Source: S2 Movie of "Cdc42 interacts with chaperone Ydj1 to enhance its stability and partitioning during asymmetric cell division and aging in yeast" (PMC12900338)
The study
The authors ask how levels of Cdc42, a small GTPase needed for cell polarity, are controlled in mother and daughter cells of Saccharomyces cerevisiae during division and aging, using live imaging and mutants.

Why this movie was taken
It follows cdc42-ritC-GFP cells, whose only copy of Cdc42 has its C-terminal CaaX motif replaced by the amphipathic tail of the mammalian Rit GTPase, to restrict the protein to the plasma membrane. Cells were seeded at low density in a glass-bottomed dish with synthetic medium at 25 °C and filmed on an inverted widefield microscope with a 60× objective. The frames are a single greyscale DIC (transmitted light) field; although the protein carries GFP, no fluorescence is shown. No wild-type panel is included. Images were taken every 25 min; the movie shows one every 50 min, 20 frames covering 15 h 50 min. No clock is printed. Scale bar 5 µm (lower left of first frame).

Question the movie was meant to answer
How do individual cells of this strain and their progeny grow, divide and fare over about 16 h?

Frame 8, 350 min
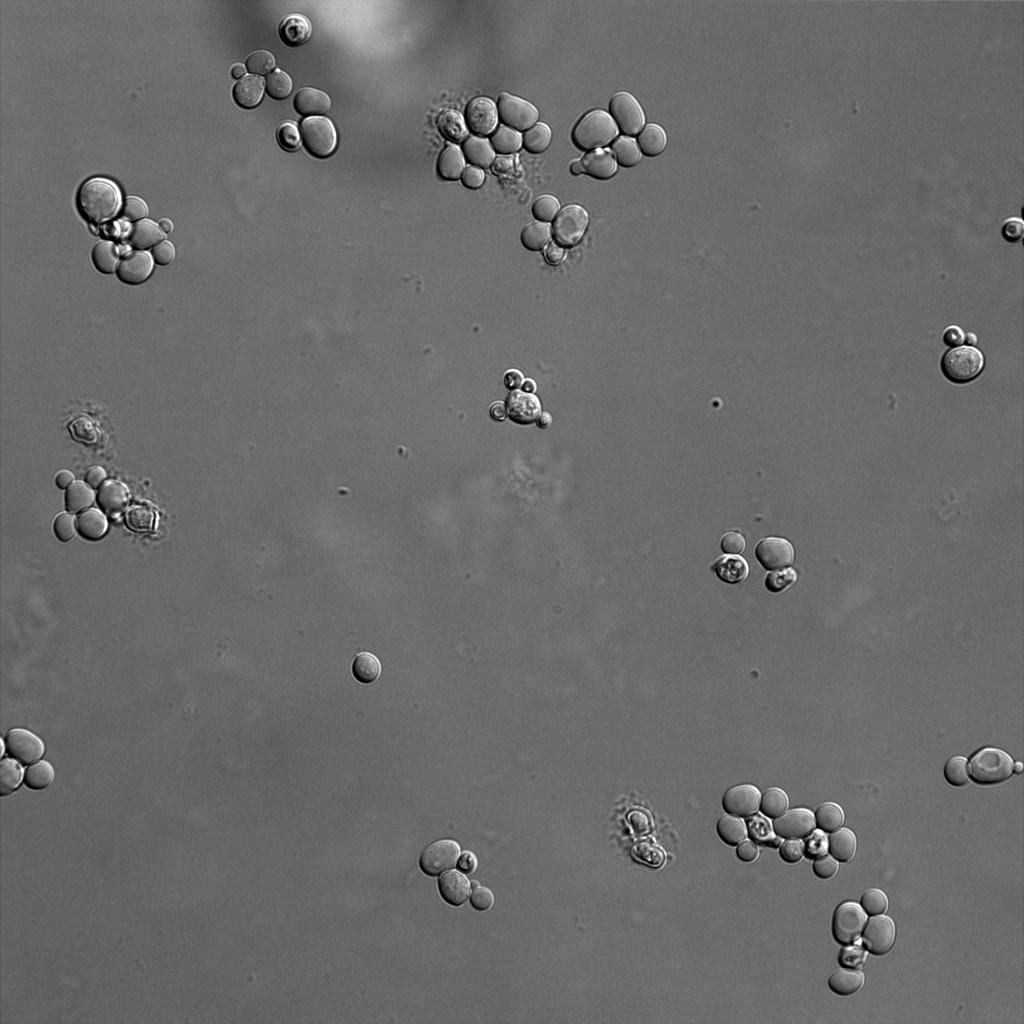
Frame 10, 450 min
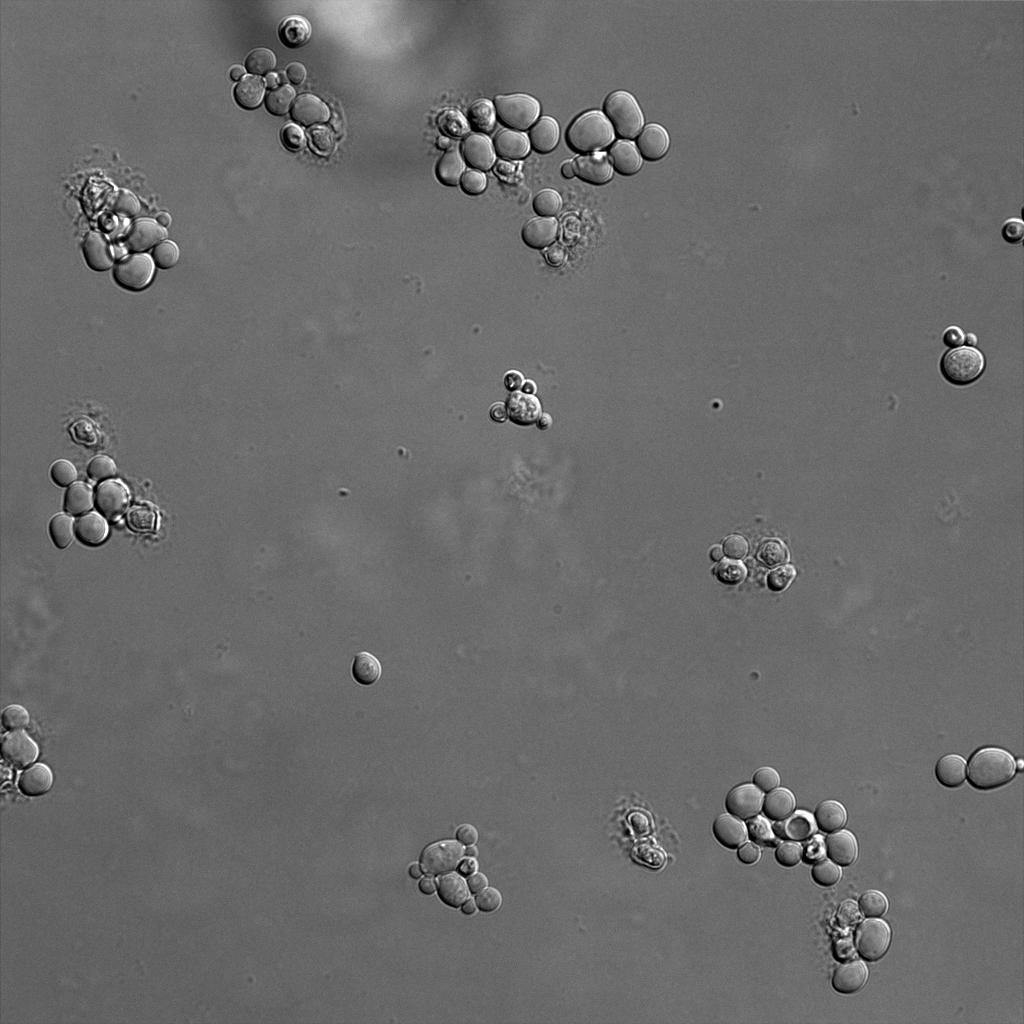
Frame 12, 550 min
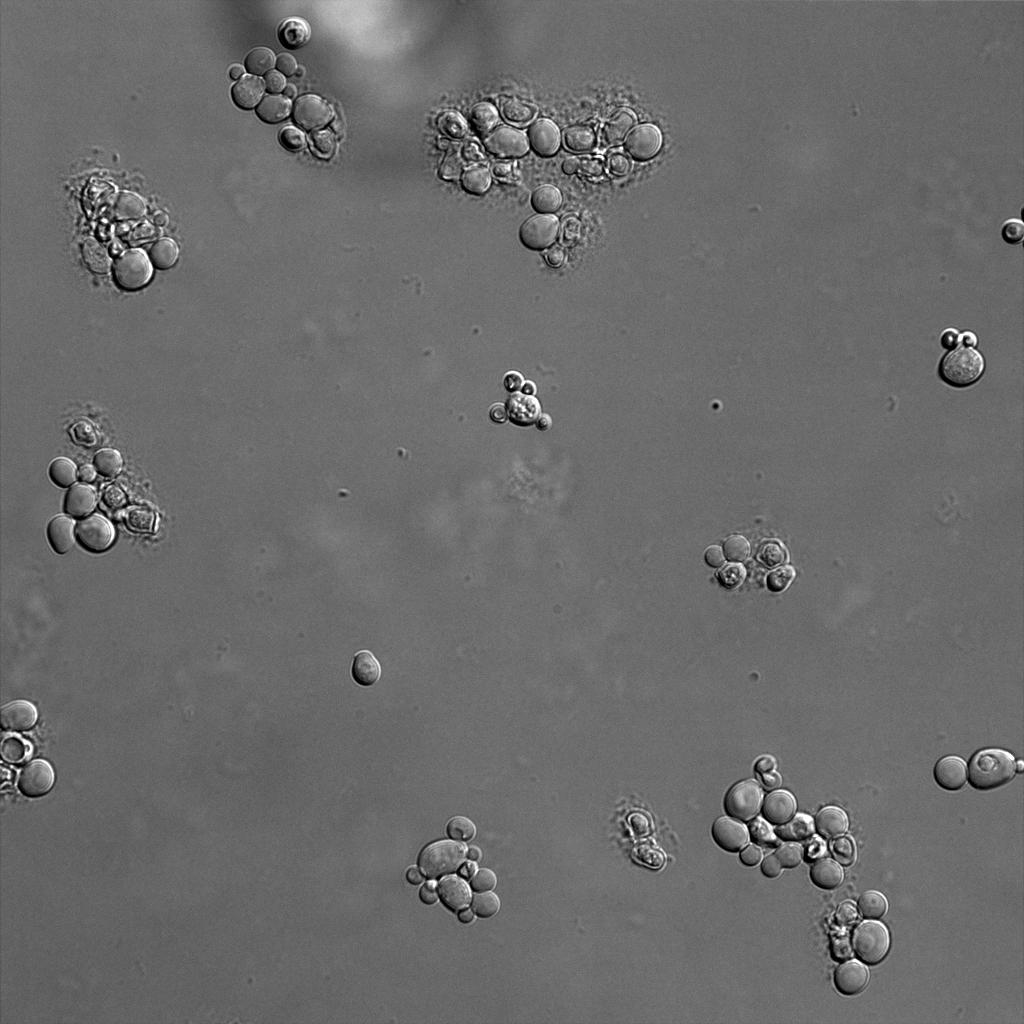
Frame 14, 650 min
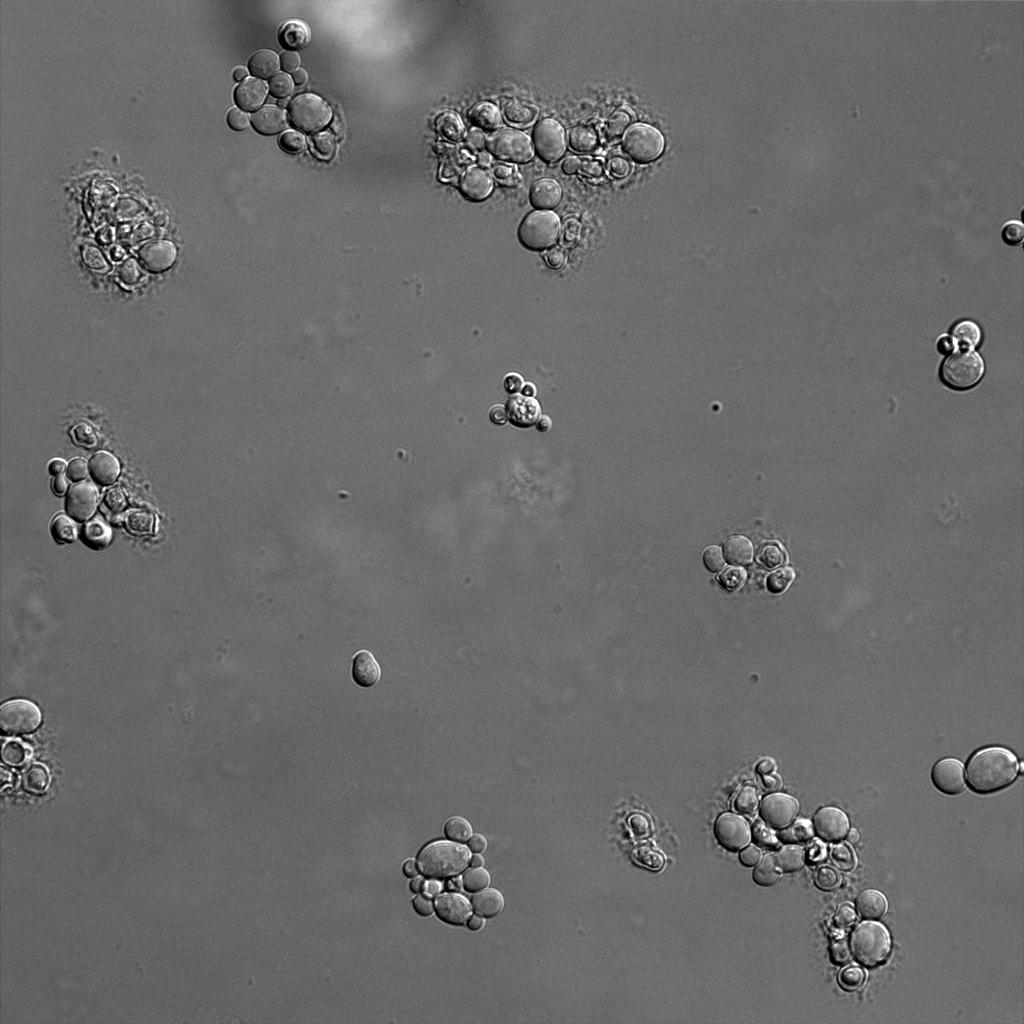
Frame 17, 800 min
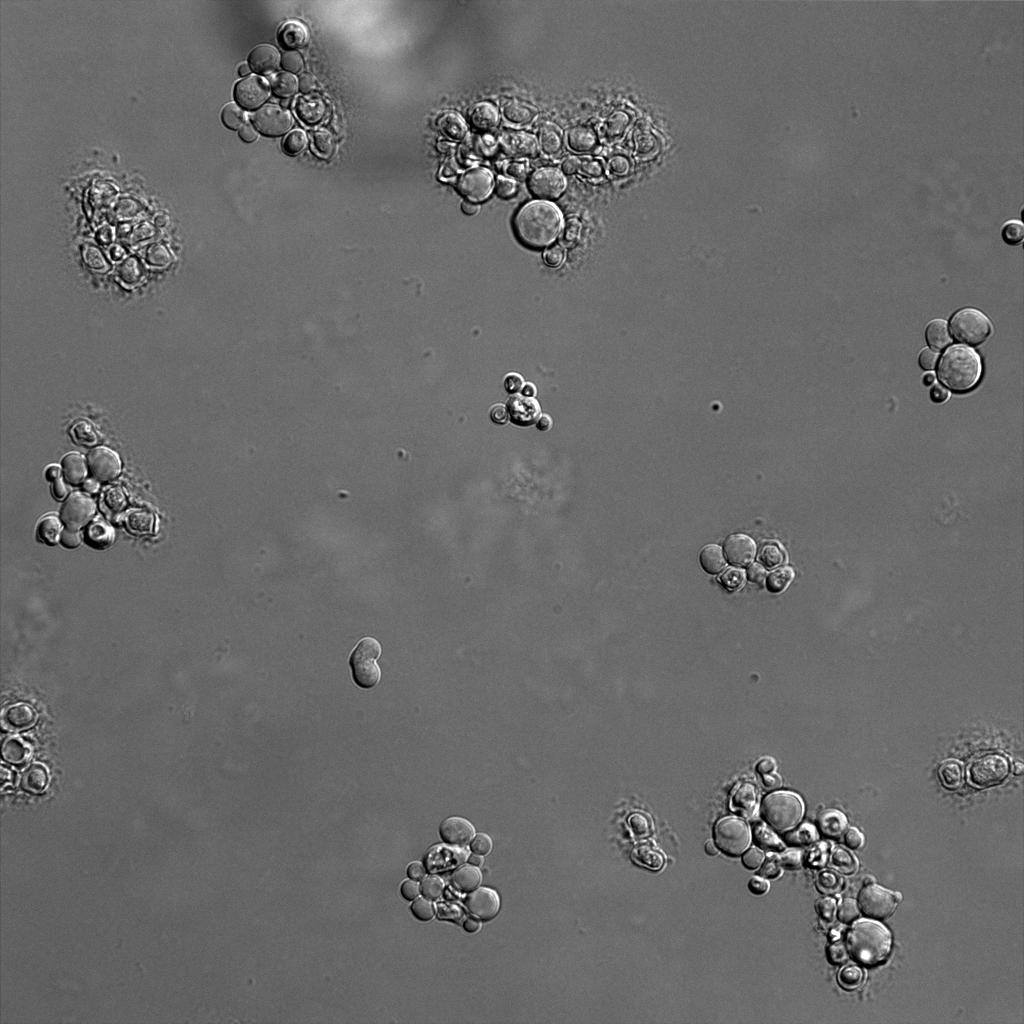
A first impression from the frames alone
Neighbouring sister-sized cells lyse almost together. Cells in this group enlarge for hours with few new buds. One bursts by 500 min and three more by 550, and the last large one by 750. Grouped rupture suggests a shared clock such as size, age since last division or inherited damage, or a local effect in which wall enzymes and debris from the first rupture weaken its neighbours. The surviving large cell touching the remnants shows that any contact effect is not immediately lethal. A chance cluster in a population with high lysis rates is also possible.

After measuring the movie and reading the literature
Touching mutant yeast burst together: chance not excluded
In one family of five touching mutant yeast cells, four burst within two successive 50-minute frames, but among 59 hand-scored deaths in 86 cells the number of relatives dying together was not clearly above chance, so a shared trigger is neither shown nor excluded.

What the claim needs first: pedigree-matched timing, separated sisters and flow. None of these can be run on this movie, so no shared trigger is shown.

The event itself is real. In one family, four of five touching cells are lysed within two successive frames: the lower cell by 500 min and three more by 550. The fifth is lysed at 750. They had enlarged for hours with almost no budding. They were not equal in size: just before the triple burst the three measured about 90, 72 and 54 um2 and the survivor 48; it reached about 80 before it was lysed.

To ask whether the timing is special I scored 59 deaths among 86 cells in 15 groups. Risk was about 0.03 per 50-min frame for the first 350 min of observation and four- to five-fold higher afterwards, with a field-wide surge at 550-600 min. With death counts per frame and age-dependent risk kept, reshuffling gave 9.2 same-frame pairs against 13 seen (p 0.13). A four-death run somewhere in the field is ordinary (p 0.66).

Some results go the other way. Counting only bursts, same-frame pairs were 9 against 4.8 (p 0.05), falling to 6 against 3.6 (p 0.14) without the family that prompted the question. That family alone has p about 0.01, but it was chosen for being striking. Simulations show the method would usually catch a three-fold rise in risk after a neighbour's death (90%), yet would catch moderate family differences only 12-22% of the time. So strong next-frame contagion is unlikely in this field, while a lineage effect is not properly tested.

Direct contact evidence agrees: the fifth cell sat against two burst relatives for 200 min and kept enlarging at about its earlier rate, and a cell of the neighbouring family touching the group lasted through 650 min. An effect faster than one frame cannot be seen.

The source paper already shows that these mutants enlarge, stop budding and die within a few divisions. Its S2 Fig B shows one family dying in sequence, Fig 3D equal Cdc42 in mother and daughter, and Fig 3B seven of 37 wild-type lineages with joint mother-daughter death. It does not test timing. A chance run under steep age-related risk is the likeliest reading (about 60%), with shared inheritance the main rival (about 27%). What makes the cells burst is untested here.

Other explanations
1. Shared lineage clock or inherited damage, about 27%. For: burst-only lean (p 0.05); pair H bursts within one interval; Fig 3B, 7 of 37 wild-type lineages with mother and daughter dying together. Against: relatives in A, F, G1 and I die hours apart or survive; the lean weakens to p 0.14 without the index family. Low power. Decisive test not possible here: scored pedigrees, GFP per cell, separated sisters.
2. Contact or debris, about 8%. For: M goes first, touching L and C, and L, T, C follow. Against: R touched burst T and C for 200 min and grew on; a cell of the neighbouring family touching L lasted frames 12-14 and was lysed at 15; ratio 1.12 with good power for a three-fold effect. A local effect within one 50-min interval is not excluded. Needs the 25-min originals, flow and separated cells.
3. A single size threshold, <5%: near-lysis areas of 54-90 um2; a very large round cell lives to the end. Graded size-dependent risk was not tested, since only this family was measured.
4. Field-wide stress causing the frame 12-13 surge: contributor possible; no wild-type panel. Many cells survive and bud through it.

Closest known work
PMC12900338 (source, opened): nearest. Same strain and movie; already shows enlargement, arrest and staggered family death. Left as new: only the timing question, which is unresolved here. PMC4383620 (passages): the budding-yeast cdc42-ritC allele, viable, slow-growing, multi-budded; no lysis timing in the passages read. PMC5597794 (passages): stochastic death in fission-yeast lineages; no sister synchrony in the passages read. Not opened, search result only: PMC5478097, PMC8703914 (wsc1 diploids die by wall and membrane failure), PMC5883977 (cell size and lifespan). The contact-lysis search gave nothing relevant.

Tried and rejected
Rejected: splice, focus or drift artefact; equal size; faster growth of R after its neighbours burst; strong next-frame contagion. Not rejected: moderate lineage effect. Age-blind, age-weighted and age-hazard nulls were run, and removal of the index family and of pair H. My first report overstated the chance reading: it pooled bursts and collapses and had no power test. Limits: one unblinded scorer, burst/collapse labels by eye, group stands for both contact and pedigree, approximate births, unknown age of cells present at frame 1, hazard estimated from the same data, one field. Crops in checks were misplaced and replaced.

